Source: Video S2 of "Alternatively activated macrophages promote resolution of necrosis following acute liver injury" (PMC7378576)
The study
The authors test macrophages polarised in culture as a possible cell therapy for acetaminophen-induced acute liver injury in mice, and examine the phenotype and function of the different macrophage populations, mouse and human.

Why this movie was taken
It is the human part of the in vitro live-imaging phagocytosis assays. Human macrophages were grown from cryopreserved primary CD14+ monocytes with CSF-1. Three panels, labelled in the frames, left to right: Human Naive (unpolarised), Human CAMs (classically activated, overnight LPS and interferon-gamma) and Human AAMs (alternatively activated, overnight IL-4 and IL-13). Colours are described for the matching mouse assay and are presumably the same here: red, Deep Red CellMask (cells); blue, NucBlue (nuclei); green, pHrodo bioparticles, with intracellular green taken as phagocytosis. The printed clock runs from 00:00 to 01:55, apparently hours:minutes; the unit is not stated. The frame interval and scale are not given.

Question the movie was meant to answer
Do the three human macrophage populations take up the bioparticles, and how do the timing and extent of uptake compare between them?

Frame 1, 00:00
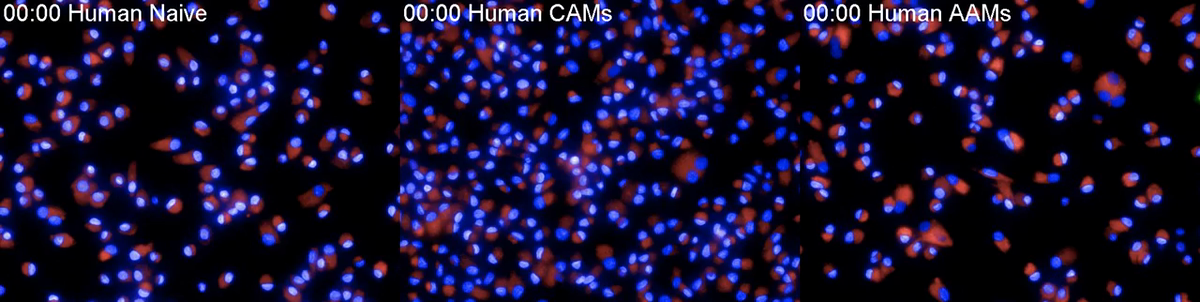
These are human macrophages, grown from blood CD14+ monocytes with CSF-1 and then left naive or polarised overnight, and the assay asks how quickly and how fully each population eats. A macrophage normally binds a particle through surface receptors, wraps it in actin-driven membrane and seals it into a phagosome, which proton pumps acidify as it matures and fuses with lysosomes. pHrodo is dim at neutral pH and brightens in acid, so its signal will report particles that have been both engulfed and acidified; binding and early uptake could pass unseen.

At the start, essentially no cell in any population carries pHrodo signal, so no appreciable acidified cargo has accumulated yet. CellMask fills cytoplasm lying mostly to one side of an off-centre nucleus. Many naive cells are compact and round, while others are drawn out into tapered bodies, suggesting polarised, possibly migrating cells. One large rounded AAM body appears to contain several nuclei; IL-4 is known to promote macrophage fusion, but overlapping cells could look the same. The CAMs are packed far more densely than the other two populations, so they may have fewer particles available per cell, and uptake must be judged per cell rather than by total signal.

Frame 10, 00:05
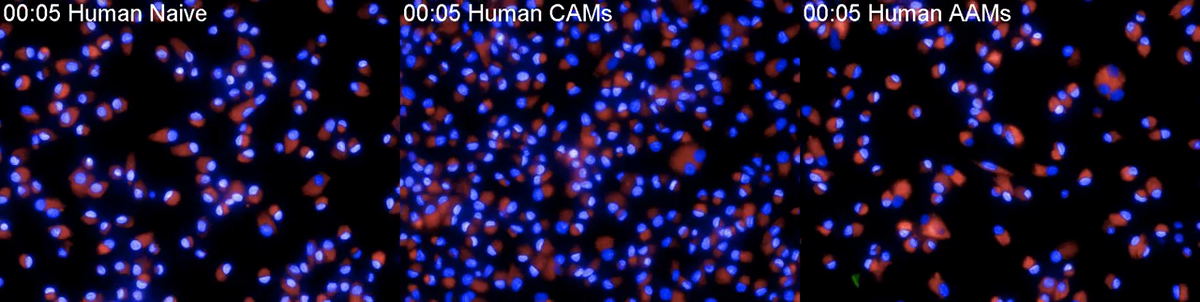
The macrophages in all three populations are still in the silent phase of the assay: five minutes in, no cell shows clear intracellular pHrodo signal. Particles may already be settling, binding or being wrapped, but none has visibly reached an acidic compartment. In other macrophages, phagosomes typically take minutes to tens of minutes to seal and acidify, so this lag says nothing yet about which population eats best. The one distinct pHrodo spot, in the AAM field, lies in cell-free space beside a macrophage with no visible CellMask around it. That ground was empty at 00:00, so the clump has just arrived, probably by settling out of the medium, and is bright enough to show without acidification. A faint pHrodo patch at the edge of the same field has meanwhile gone, which also suggests loose particles moving in the medium. Neither should be counted as uptake.

The naive cells keep their shapes and spacing, and the whole field shifts together, which is stage movement. The tapered cells have therefore not measurably crawled, which weakens my suggestion that they were migrating; they may simply be polarised and adherent.

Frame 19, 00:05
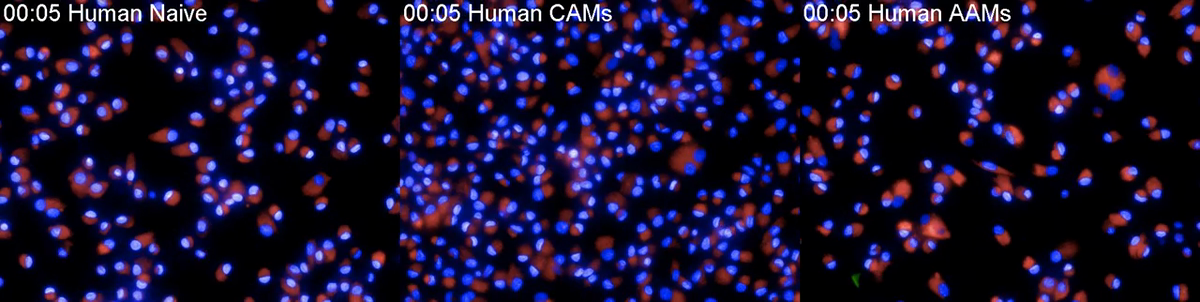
The macrophages did not change: the clock still reads 00:05, every cell in all three populations keeps its exact place and shape, and none has gained intracellular pHrodo signal. This is one time point held on screen, so it neither lengthens the lag before acidification nor shows that binding and engulfment have failed to start.

The pHrodo clump among the AAMs also keeps its shape and its place relative to nearby cells, outside any visible CellMask. It still should not be counted as uptake.

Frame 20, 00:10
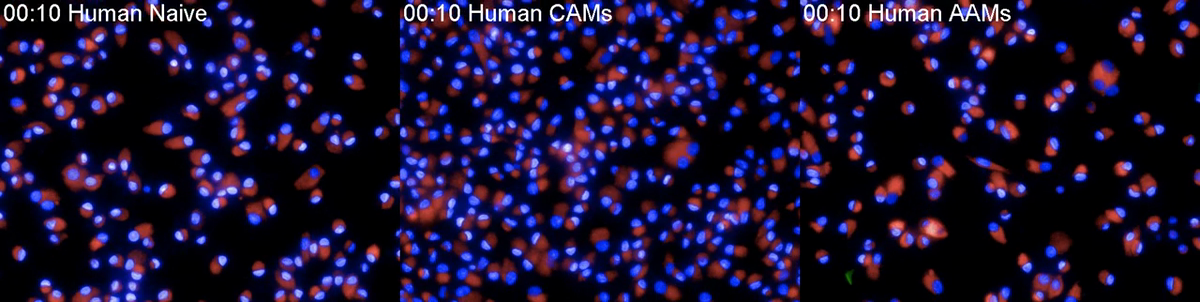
Ten minutes in, the macrophages are still in the silent phase: no cell in any population has clear intracellular pHrodo signal, so little or no cargo has reached an acidic phagosome. The lone pHrodo clump among the AAMs remains outside any visible CellMask and still should not be counted.

What has begun to show is cell motility. Against the shared drift of the naive field, one large naive macrophage has moved its nucleus by a good part of a nuclear diameter away from its compact neighbour, and its cytoplasm has gone from a long oval to a broader, squarer shape. Actin remodelling probably drives this crawling and reshaping, which could help a macrophage sample more surface for particles, but no capture is visible here. Most neighbours hold their places, so my earlier doubt about migration was too broad: at least some naive cells do move. The populations cannot yet be ranked by uptake.

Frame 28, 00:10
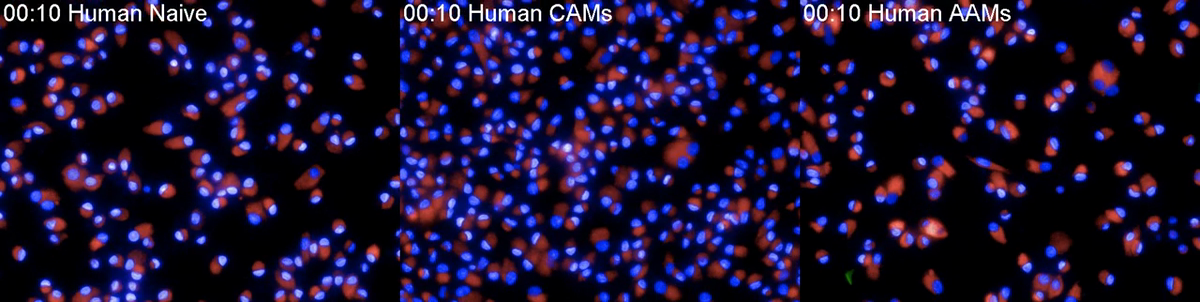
The macrophages did not change: the clock still reads 00:10, cells in all three populations keep their shapes, places and neighbours, and none has gained intracellular pHrodo signal. This is the same time point held on screen, so it neither lengthens the lag before acidification nor helps rank the populations.

The CAMs do, however, bear on an earlier reading. One unusually large CAM body carries two nuclei at its edge, either a binucleate macrophage or a large cell overlapped by a neighbour. Large, apparently multinucleated bodies are therefore not confined to the AAMs, which weakens my link between the AAM example and IL-4-driven fusion; such cells may have formed during CSF-1 culture, before polarisation, and no fusion has been seen here.

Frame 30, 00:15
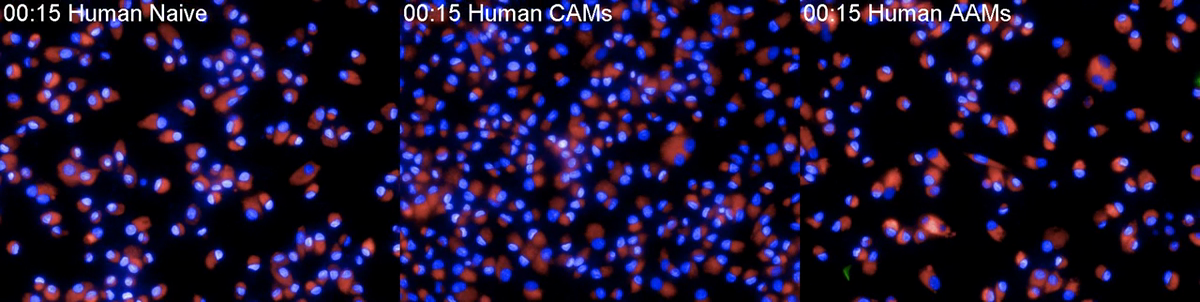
The macrophages are still in the silent phase at fifteen minutes: no population shows clear intracellular pHrodo signal, so little or no cargo has reached an acidic phagosome. In the AAM field a second pHrodo spot now appears at the very edge. It probably came into view as the field shifted and cannot be assigned to a cell, while the original clump still lies outside any visible CellMask. Neither should be counted as uptake.

The naive macrophages are reshaping. Once the shared drift is discounted, one tapered cell has shortened: its nucleus moved about half a nuclear diameter toward a cytoplasmic tip that held its place. A tapered neighbour broadened without moving its nucleus. This probably reflects actomyosin contraction against adhesions at the tip, either pulling in the rear of a crawling cell or partly rounding it up. My early view of the tapered cells as simply static and adherent was therefore too strong, though no sustained migration or particle capture is visible.

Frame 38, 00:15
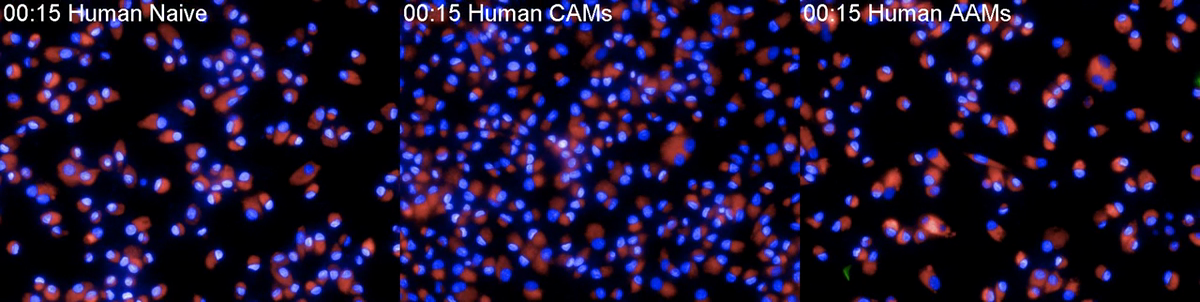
The macrophages did not visibly change: the clock still reads 00:15, cells in all three populations keep their shapes and neighbours, and none has gained intracellular pHrodo signal. The two pHrodo spots in the AAM field also stay put, outside any clearly assignable cell. This is probably one time point held on screen, so it does not lengthen the lag before acidification or help rank the populations.

The still CAMs do show how these cells are organised. Many have an indented or crescent-shaped nucleus pressed against one edge, with the CellMask-filled cytoplasm bulging to the other side. The nucleus lies on different sides in different cells, so this reflects each cell's own asymmetry and not a misalignment of the two channels. Indented nuclei are typical of monocyte-derived cells. One compact, unusually bright CAM nucleus in a crowded cluster could have condensed chromatin, as in a dying cell, but overlapping nuclei would look similar.

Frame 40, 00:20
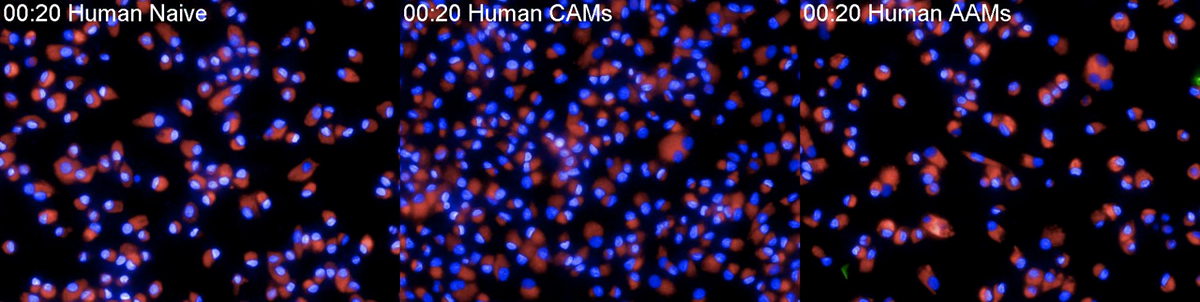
At twenty minutes the macrophages are still in the silent phase: no population shows clear intracellular pHrodo signal. The spot at the AAM field's edge is more exposed but still cannot be assigned to a cell, and the other clump remains outside visible CellMask, so the lag before detectable acidification now reaches twenty minutes without ranking the populations.

The naive macrophages do show local movement. Relative to the shared drift, one small cell has closed the gap to a larger neighbour, its nucleus now stretched and dimmer against the neighbour's broadened cytoplasm. This is probably contact or partial overlap through membrane spreading; neither fusion nor engulfment of one cell by the other is shown. In the crowded cluster, a nucleus with little visible cytoplasm has apparently moved about one nuclear diameter into a gap between two cells, either by crawling or because that cell is loosely attached. Most others hold position, so motility remains confined to a minority and is not yet linked to particle capture.

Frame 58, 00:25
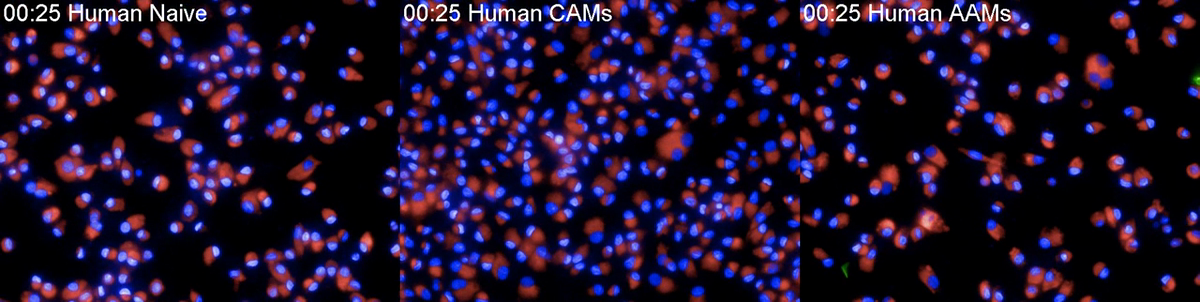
The macrophages remain in the silent phase at twenty-five minutes: no population has clear intracellular pHrodo signal, and the AAM clumps stay outside any assignable cell. The populations still cannot be ranked.

Naive cells continue to reshape in place. One oval macrophage has lengthened, its cytoplasm extending away from a nucleus that barely moved, probably by actin-driven protrusion, while the tapered cell beside it is almost unchanged. In a nearby pair, a dim nucleus that lay against the shared cytoplasm now sits on its far side, opposite the brighter nucleus. This suggests two overlapping cells sliding past each other, though a nucleus moving within one binucleate cell is possible.

An isolated nucleus without visible CellMask has shifted by about a nuclear diameter, and a blurred cell now overlies the crowded cluster. Both are probably loosely attached cells, perhaps dying or poorly spread. Among the AAMs, the brightest elongated cell has become more compact, so reshaping is not confined to naive cells.

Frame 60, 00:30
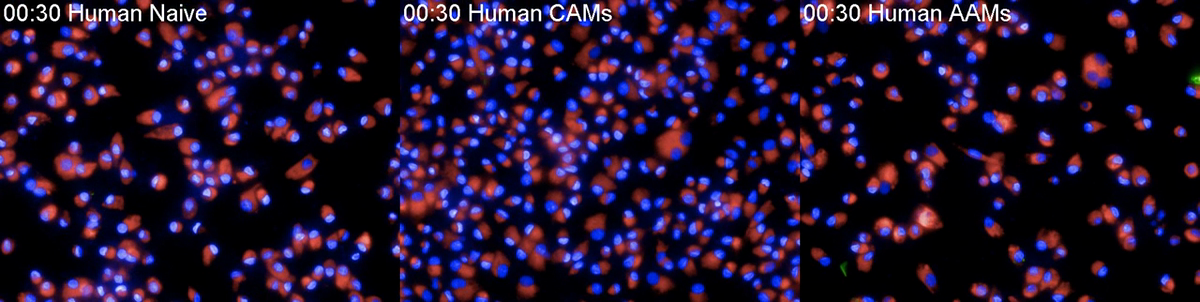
The silence is just starting to break among the AAMs. At thirty minutes one AAM at the field's edge takes on a faint pHrodo tint over its CellMask; its pHrodo-to-CellMask ratio, flat until 00:25, has risen by about 70%, which fits cargo beginning to acidify. No naive cell or CAM has clear signal. Of the two AAM clumps, one stays in open ground; the other now visibly abuts a macrophage cut off by the field's edge, and could be bound to it or inside it.

Until now the clearest change in all three populations was CellMask brightening, by about 40% per naive cell, 55% per CAM and 20% per AAM since the start. The cells are probably still taking up dye, though display scaling could contribute.

The naive pair I described as sliding past each other has now separated. The dimmer nucleus has moved about a nuclear diameter away and carries its own rim of CellMask, so these were two overlapping cells. Elsewhere, two naive cells have appeared in ground that was empty five minutes ago, and the blurred cell over the crowded cluster has gone. Such jumps are too fast for ordinary macrophage crawling, so these are probably loosely attached cells drifting or settling. Adherent cells instead reshape in place, and none of this is linked to particle capture.

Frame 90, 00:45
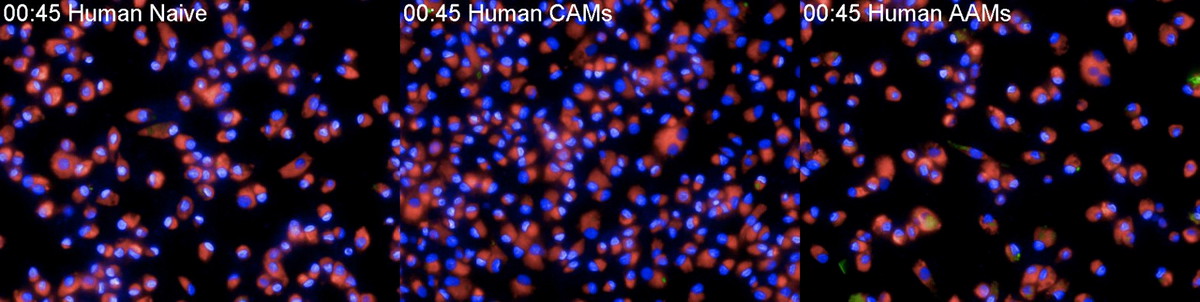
The silent phase is ending: some macrophages now hold pHrodo signal inside the cell body, so engulfed particles have probably reached acidifying phagosomes. AAMs lead. The AAM at the field's edge that was tinted at 00:30 is clearly positive by 00:35 and dominated by pHrodo by 00:40. The tip of the thin elongated AAM is positive by 00:40, and the large bright cell turns at 00:40 to 00:45. About 6% of AAMs are clearly positive at 00:45. In the naive field, one tapered cell gains faint, grainy signal through its cytoplasm, building from about 00:35 to 00:45 while the cell barely moves. The gradual rise within cells that hold their places fits cargo acidifying after silent uptake, probably as proton pumps load maturing phagosomes, rather than clumps landing on top.

CAMs show only a few small, faint spots that cannot be firmly assigned to cells. Responders are few and CAM crowding may limit particles per cell, so any ranking is provisional. A naive-field speck beside a rounded macrophage was already present at 00:30 and stays outside its CellMask, so extracellular clumps are not confined to AAMs.

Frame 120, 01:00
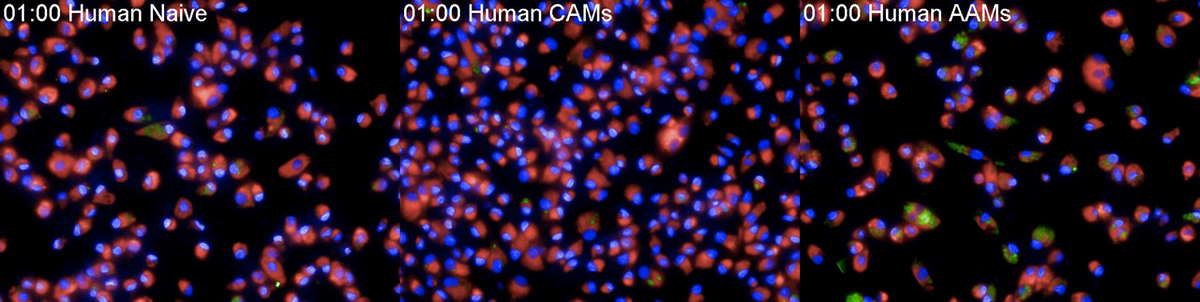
The macrophages are now accumulating acidified cargo, and the AAMs are pulling ahead: by 01:00 about 27% of them are clearly pHrodo-positive, against about 4% of naive cells and 3% of CAMs. The large AAM brightens steadily from 00:50 until pHrodo signal fills much of its cytoplasm, and the thin elongated cell becomes strongly positive. Early responders grow brighter while new ones appear, so continued uptake and progressive phagosome acidification probably both contribute.

Naive cells follow more sparsely. The tapered responder intensifies, and in the crowded cluster one macrophage gains a discrete spot by 00:50 and its neighbour gains spots by 00:55. These persist inside the cell bodies, as expected for individual or clustered phagosomes, while a nearby spread, angular cell remains negative. Elongation alone therefore does not predict uptake.

Most CAMs stay negative, but one well-spread CAM now carries several discrete puncta within its cytoplasm, so at least some CAMs can engulf and acidify. Polarisation could limit capture in the others, or their phagosomes could acidify less; in other work, interferon-gamma delays phagosome maturation (PMC9713710) and IL-4-type macrophages acidify phagosomes more than classically activated ones (PMC10456865). Crowding may also reduce particles per cell, so weak signal does not prove weak engulfment.

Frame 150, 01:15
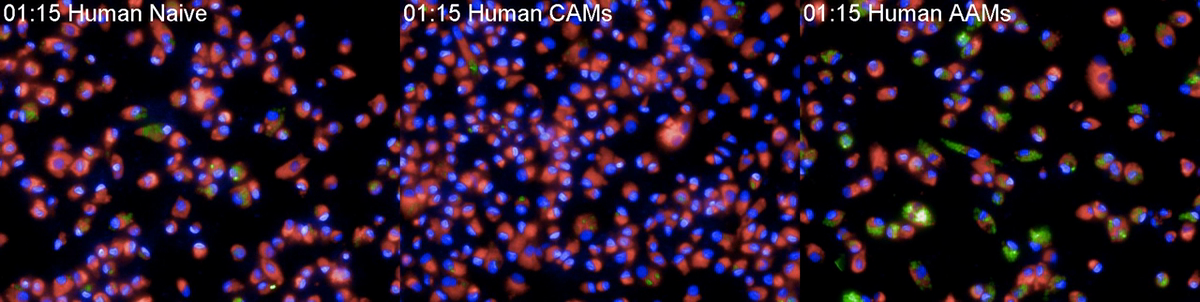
The phagocytic response is broadening and deepening, with AAMs still ahead. The large AAM goes from strong to near-saturating pHrodo signal by 01:15, its neighbours and the thin elongated cell also brighten, and about half of all AAMs are now clearly positive. Display saturation may hide further gains in the brightest cell.

Naive macrophages are recruiting too, from about 4% to 15% positive since 01:00, but the AAMs gained more cells in the same time, so the gap between them has widened. In the crowded cluster, the spotted cell gains brighter puncta against a more diffuse signal, which fits added or further acidified phagosomes. A rounded cell that was negative at 01:00 becomes positive by 01:10. Another responder gains pHrodo grains from about 01:05 in a thin extension beyond its CellMask-rich body; these are probably phagosomes in thin cytoplasm, although particles bound outside cannot be excluded. The spread, angular cell changes its outline yet stays negative, so responsiveness differs within one population.

CAMs stay at about 3% positive, although the well-spread CAM keeps its internal puncta. Reduced capture, delayed acidification and crowding remain unseparated.

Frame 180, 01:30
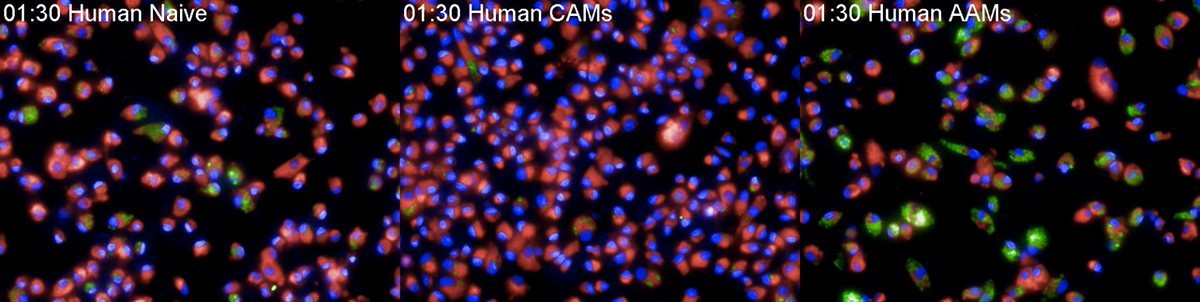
The phagocytic response keeps widening as well as deepening. About two thirds of AAMs are now clearly pHrodo-positive, up from half at 01:15; the large AAM stays near display saturation and its neighbours brighten. The thin elongated AAM keeps its length and place while it loads. Loaded AAMs are also losing CellMask, down by nearly a fifth since 00:55, while their negative neighbours have gained a little. The two groups were equally bright before uptake, so the loss goes with loading; cargo may displace dye-rich cytoplasm, or stained membrane may be drawn into phagosomes.

Among naive macrophages, the positive share rises from about 15% to 22%. The rounded responder steadily gains pHrodo signal, and a small cell at the cluster's edge goes from faint to distinctly positive by about 01:25. The grains beyond another cell's CellMask-rich body stay with it for the whole interval and also lie on the opposite side of its nucleus. This favours phagosomes in thin cytoplasm, though firmly bound particles remain possible. Large, well-spread neighbours stay negative, so spreading alone does not predict uptake. One small negative cell moves about a nuclear diameter into contact with a neighbour.

A few more CAMs join, to about 8%, but most remain negative at ninety minutes; poor capture, slower acidification and crowding are still unseparated.

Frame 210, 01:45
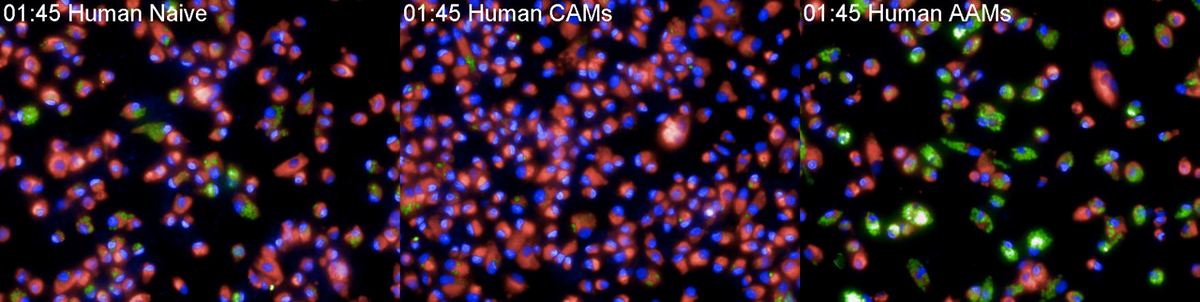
The macrophages are still loading, and the AAM lead now rests on more heavily loaded cells. The share of positive AAMs rises only slightly, to about 72%, but their pHrodo-bright area grows by about 40% in fifteen minutes, and several cells besides the large AAM approach display saturation, including some well away from it. Further uptake and continued acidification of earlier cargo probably both contribute.

Naive cells keep joining, to about 29% positive. A strongly positive naive macrophage fills with denser, grainy pHrodo signal as its body extends, consistent with many phagosomes. The spotted responder in the cluster holds its cargo in place while its grainy neighbour moves away by more than half a nuclear diameter. The spotted cell's nucleus shifts from over its cargo to the far edge of the cell, probably as the cell stretches or turns. The angular cell retracts its thin tail by 01:35 yet stays negative, so shape remodelling does not ensure uptake.

CAMs remain largely negative, with clear signal in only about one in ten. Their low response has now lasted 105 minutes, making a brief delay less likely, but crowding, poor capture and slower acidification remain unseparated.

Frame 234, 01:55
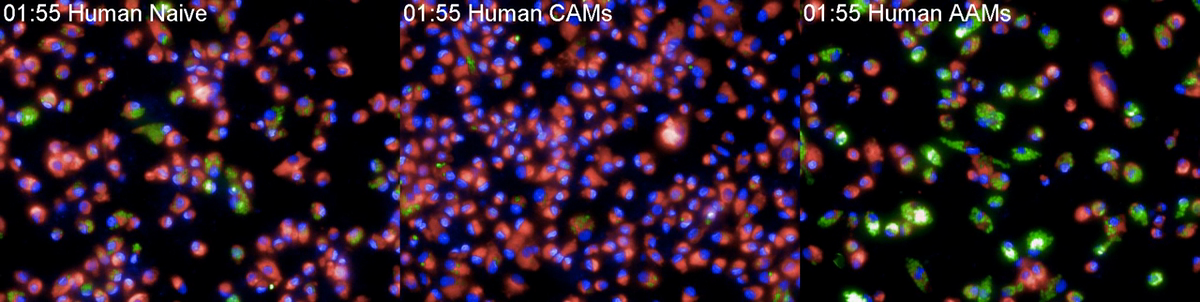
The macrophages end the recording with the same order of acidified cargo: about 76% of AAMs, 34% of naive cells and 10% of CAMs are clearly pHrodo-positive. AAM loading has not levelled off: their pHrodo-bright area grows by nearly a fifth from 01:45, and a cell near the thin elongated responder brightens to near display saturation. The large elongated, CellMask-rich AAM remains negative, so IL-4 and IL-13 have not made every cell an equal eater.

Naive cells also keep gaining responders while rearranging cargo they hold. The spotted responder and its grainy neighbour come into contact again by 01:55: the spotted cell's nucleus, with a new bright punctum beside it, now lies against the neighbour, away from most of the earlier cargo. The angular macrophage pushes out a pointed corner, probably by actin-driven protrusion, yet stays negative.

Most CAMs show weak signal or none at 115 minutes, but several, including the well-spread cell, hold unmistakable internal puncta. CAMs therefore accumulated less detectable acidified cargo. Crowding alone is an unlikely cause: among cells with similar numbers of close neighbours, about 11% of CAMs are positive against 37% of naive cells and 74% of AAMs. Particle dose per well, poor capture and slower acidification remain unseparated.

